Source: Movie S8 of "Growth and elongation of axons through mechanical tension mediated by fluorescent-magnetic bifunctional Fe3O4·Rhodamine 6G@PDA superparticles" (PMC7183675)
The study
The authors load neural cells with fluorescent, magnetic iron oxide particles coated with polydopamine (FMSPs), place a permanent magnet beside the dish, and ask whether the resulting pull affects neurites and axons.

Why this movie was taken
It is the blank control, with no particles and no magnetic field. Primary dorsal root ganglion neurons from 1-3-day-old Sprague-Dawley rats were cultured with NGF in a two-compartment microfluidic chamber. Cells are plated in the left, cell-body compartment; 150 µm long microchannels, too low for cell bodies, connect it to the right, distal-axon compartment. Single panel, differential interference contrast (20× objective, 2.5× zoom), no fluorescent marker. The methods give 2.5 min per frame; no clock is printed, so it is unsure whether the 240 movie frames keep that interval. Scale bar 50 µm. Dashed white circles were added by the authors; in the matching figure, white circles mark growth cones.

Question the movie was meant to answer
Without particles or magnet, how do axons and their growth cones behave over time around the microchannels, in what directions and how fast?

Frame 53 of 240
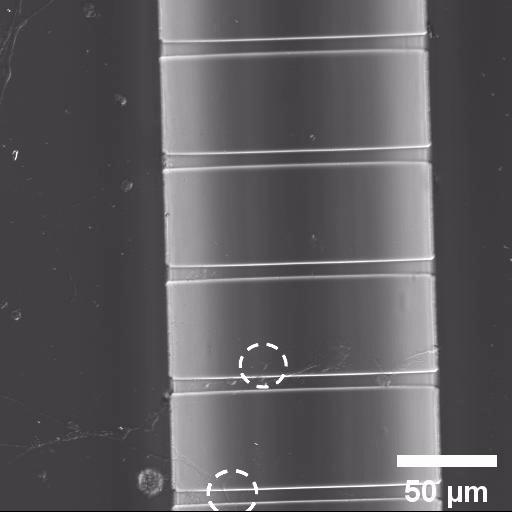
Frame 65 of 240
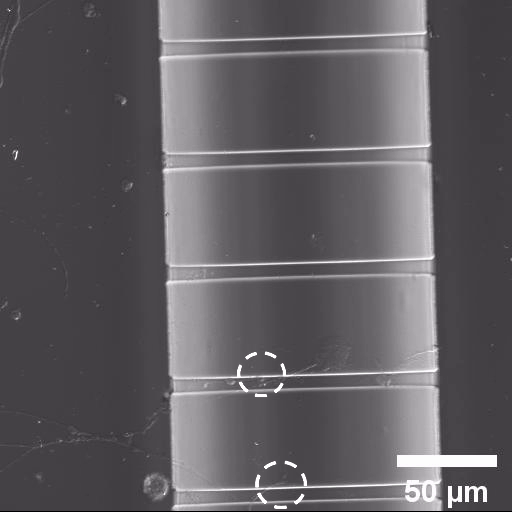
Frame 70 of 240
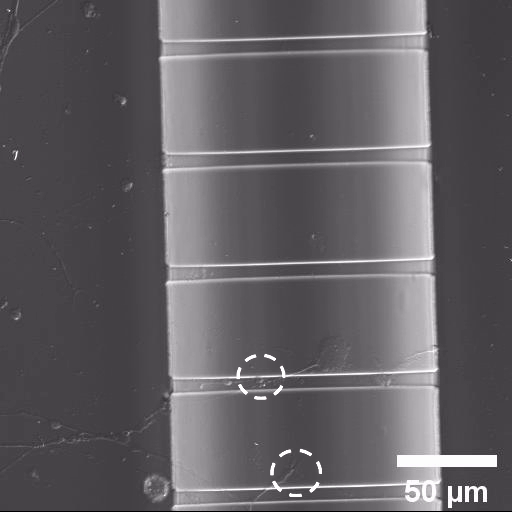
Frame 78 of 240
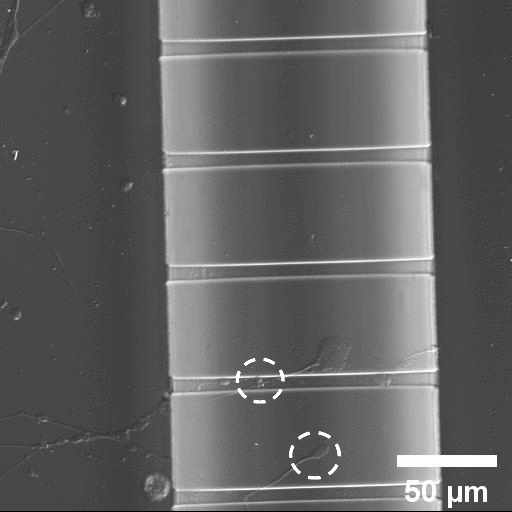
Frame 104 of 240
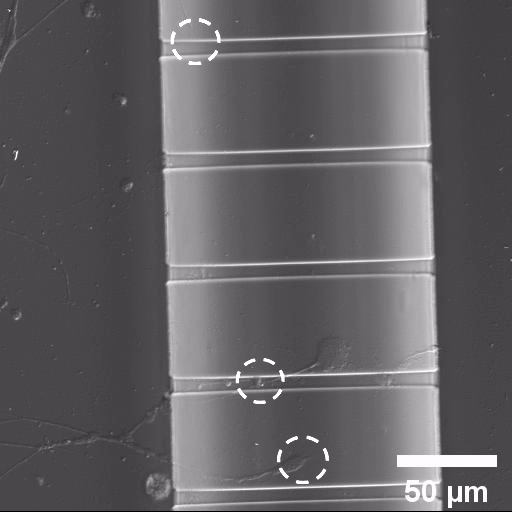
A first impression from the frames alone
Marked axons run distally only near a channel wall and turn across the axis between channels, giving a staircase path. Seen in the frames: when the circled tips are read against the channel lines, heading depends on distance from a wall. The lower axon runs almost purely distally, about 35 µm, while its circle stays on the wall of the lowest channel. It then turns to roughly 45 degrees as soon as it leaves. The third axon gains about 25 µm distally within roughly 10 µm of the first channel's wall. It then gains only about 4 µm distally while moving about 30 µm sideways across the middle of the barrier, and turns distal again (about 30 µm) at the next channel. All three long wall encounters go with a distal run. The notes treated these as brief, separate biases, but together they form a pattern. Established knowledge: growth cones can follow topographic steps. Inference: the wall step may act as a leaky rail that turns the tip without holding it, or the gap, coating or NGF supply may be better beside channels. Caution: only two axons were followed, the tips are often hidden by the bright wall line, and the circles are hand-placed and interpolated.

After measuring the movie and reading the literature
Some axons follow channel walls, others cross
In three chambers without magnetic pull, 6 of 7 testable axon tracks ran more along the channel axis near a wall than away from it (one by a negligible margin), while 0 of 5 did in the magnet-pulled chamber, so any guidance by the walls is weak and its cause is untested.

Growth cones that meet a ridge often turn along it. The question is whether DRG axons in this control do so, advancing beside channels and moving sideways between them.

The evidence against comes first. When real tips are read by hand in this movie, heading does not depend significantly on wall distance (two axons, p=0.24). The lower axon does not run along its wall. It crosses the channel to the far wall by frame 53, comes back by about frame 62 in a V, then gains 17.5 µm distally in open barrier before retracting. So 'only near a wall' is wrong, and the reader's distances, though mostly correct, describe the authors' circles.

The third axon does make a staircase. It crosses its first channel obliquely, then advances 33 µm while 4-12 µm off the wall. It moves 32 µm sideways with no distal gain, then follows both walls of the second channel for a net 36 µm. That is one clear episode of running along walls out of the three encounters named.

Because near zones cover 49% of the field, I measured circle tracks in the three other chamber movies. Among tracks without magnetic pull, 6 of 7 testable ones are more axial near walls, one negligibly (sign test p=0.06). Pooled over nine tracks, the axial share falls from 0.65 inside channels to 0.36 beyond 15 µm. The contrast beats shifted-wall nulls (p about 0.007) and survives dropping any track, mouths or retraced ground. Movies S6 and S7 show it without this one (p=0.002-0.028). But 0 of 5 treated tracks show it, so 6 of 12 overall, and all tracks pooled give p=0.08-0.20. I separated the treated group after seeing the data, with one movie per group, so the difference (p=0.004) cannot be pinned on the magnet. The test has about 10% false positives, and circles sometimes lead the visible tip.

What is seen is a modest near-channel axial bias in circle tracks without pull. What is untested is its cause. Leaky edge guidance is my best inference (about 50%); chance and circle placement (30%) or a better corridor beside channels (20%) remain.

The source paper reports crossing speed only and says controls have no preferred orientation. Fig. 7d shows only the lower axon, and the supplement text has no heading data. Elsewhere the behaviour is known: neurites on 6 µm steps switch between parallel and perpendicular, growth cones follow or cross ridges in time-lapse, and axons follow PDMS walls. Only the setting is new.

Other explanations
1. Chance plus hand-placed, interpolated circles in a few meandering axons, about 30%. For: hand tips in this movie p=0.24; 6 of 12 tracks overall; the lower axon's 'wall run' is a V. Against: S6+S7 repeat it without this movie.

2. A permissive corridor in and beside channels (gap height, coating, medium), about 20%. For: the axial share and median step are highest inside channels (5.6 against 3.4-4.3 µm per 6 frames outside), and the third axon's 33 µm run was 4-12 µm off the wall. Against: nothing in the movies measures gap, coating or supply.

3. Following older neurites in channels. For: the channel holding the stationary mid-movie circle, and one in S6, already carry neurites. Against: none seen on the third axon's path, though a thin one could be missed in DIC.

4. Drift or splicing: not the cause (drift about 2 px or less, no frame jump). Focus shifts change line contrast only.

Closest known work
Nearest: PMC9417336 (passages opened). Cerebellar neurites on micron steps: low-angle neurites are deflected along the edge, those over 60 degrees mostly cross; on 6 µm steps neurites 'are switching between perpendicular and parallel orientation along the step edges'. Same: the staircase. Differs: fixed images, open steps, other neuron.

PMC3520951 (passages opened): 5-min time-lapse of chick spinal cord growth cones on 1.3 and 3 µm ridges; they turn parallel or cross depending on ridge height and spacing. Differs: open ridges, other neuron.

PMC11497309 (passages opened): axons grow along PDMS channel walls, stated as already reported. Differs: axons confined inside.

PMC10993768 (passages opened): DRG and spiral ganglion neurites follow or leave designed microfeatures.

Left as new: only the setting, DRG axons meeting channel walls from the barrier side of a leaky chamber, and the count given here. One search for that setting showed no such report in titles and abstract openings.

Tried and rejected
Rejected: the lower axon running along its wall; 'only near a wall'; drift and splicing; my earlier wording that magnetic pull abolishes the bias (one movie per group). The hand-tip test in this movie came out not significant. The local-contrast sheet was unreadable and replaced. Circle detection failed on the other movies at first and was refitted. Retracing, mouth entry and single-track dominance did not remove the pooled bias. Not done: hand tips in S5-S7. Movies S1-S4 were not opened; their captions do not describe this chamber assay.

